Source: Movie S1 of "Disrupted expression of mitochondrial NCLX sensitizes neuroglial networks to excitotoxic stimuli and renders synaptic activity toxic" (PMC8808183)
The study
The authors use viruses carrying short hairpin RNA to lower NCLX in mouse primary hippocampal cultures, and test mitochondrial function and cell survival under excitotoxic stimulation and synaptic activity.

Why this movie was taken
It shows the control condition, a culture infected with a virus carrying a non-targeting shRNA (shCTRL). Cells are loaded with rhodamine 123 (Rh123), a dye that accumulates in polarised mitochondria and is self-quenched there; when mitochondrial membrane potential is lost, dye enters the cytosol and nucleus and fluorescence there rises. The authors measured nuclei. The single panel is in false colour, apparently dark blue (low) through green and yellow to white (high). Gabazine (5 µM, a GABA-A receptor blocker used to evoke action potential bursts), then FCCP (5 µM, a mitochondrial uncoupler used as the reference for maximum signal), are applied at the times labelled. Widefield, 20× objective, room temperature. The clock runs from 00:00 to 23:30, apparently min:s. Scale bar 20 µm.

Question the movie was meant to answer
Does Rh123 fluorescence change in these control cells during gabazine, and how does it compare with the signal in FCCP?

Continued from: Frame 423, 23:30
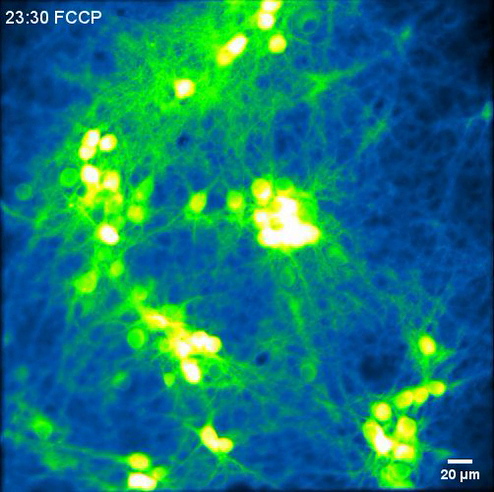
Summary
These neurons and glia power ATP synthesis with the proton gradient across the inner mitochondrial membrane, which also holds Rh123 quenched in the matrix. At 00:00 most cells kept dim perinuclear rings around dark nuclei; four bright somata had probably lost some potential already or were heavily loaded. Gabazine, labelled from 01:02, should have raised calcium and ATP load through bursting, but neither firing nor calcium is recorded. Most cells nonetheless stayed polarised until FCCP. Three somata released dye: one from about 08:30, rising and falling; a second from about 14:24, steeply after 16:54; a third steeply from about 20:20 and still rising at 21:06. The solitary cell brightened slightly after 16:00. FCCP (labelled from 21:06) acted visibly from 21:14. The field reached half its final rise by about 21:25 and nine-tenths by 21:50, filling nuclei and neurites, with a near-plateau by 22:48.

By 23:30 all three responders far exceed their gabazine signal. Of the originally bright cells, the single and mid-field ones rise clearly and the pair modestly. Unless neighbours' blur explains this, they had kept some potential. One of the pair also faded by about 40% near 05:00 and recovered, so it was not simply dead.

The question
In most control cells, Rh123 does not rise during about twenty minutes of gabazine: at 48 initially dim positions, mostly cell bodies, the typical late-gabazine rise was under 1% of the later FCCP rise, and only three exceeded a fifth. Those three reached about 35–40%, 40% and 50% of their own FCCP rise. These fractions assume the display scale is linear, and cells at its top may be underestimated in FCCP. Compare 01:10 or 07:02 with 21:00, which shows all three responders before FCCP acts, and 22:48 to 23:30 for the maximum. Small nuclear changes remain uncertain, because focus changes after 07:02 and out-of-focus light overlaps nuclei. Without a vehicle recording, gabazine cannot be shown to have caused the three events. In the companion NCLX-knockdown movie, 9 of 109 dim positions exceeded a fifth and the typical rise was about 4%, but one field each, with possibly different display ranges, is too little to compare.

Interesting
First, depolarisation in gabazine can apparently reverse. The first responder rose twice, the second faded by about a sixth, and one originally bright cell dimmed and recovered; the responders all brightened again in FCCP, so they still held quenched dye. This suggests partial repolarisation and re-quenching. I am moderately confident; dye loss, cell movement or mitochondria depolarising in turn remain possible. Simultaneous matrix calcium and non-quenching TMRM imaging would test this.

Second, the responders may share a cell type. All three have angular somata with visible processes, as does the slightly brightening solitary cell, while many small round neighbours stayed dim. They might be neurons carrying heavier burst loads, but so few cells make this a weak guess. Calcium imaging followed by staining for neuronal, interneuron and glial markers in the same field would test it.

Third, FCCP acts in a staggered order: the solitary cell and lower pair reach half their rise by about 21:20, the mesh by 21:26, the mid-field group by 21:30 and the soma beneath the first responder's processes a few seconds later. The order is clear, the cause is not. Drug access, dye load and reserve proton pumping could contribute; fast local perfusion with a co-applied tracer, plus varied dye loading, would help separate them.

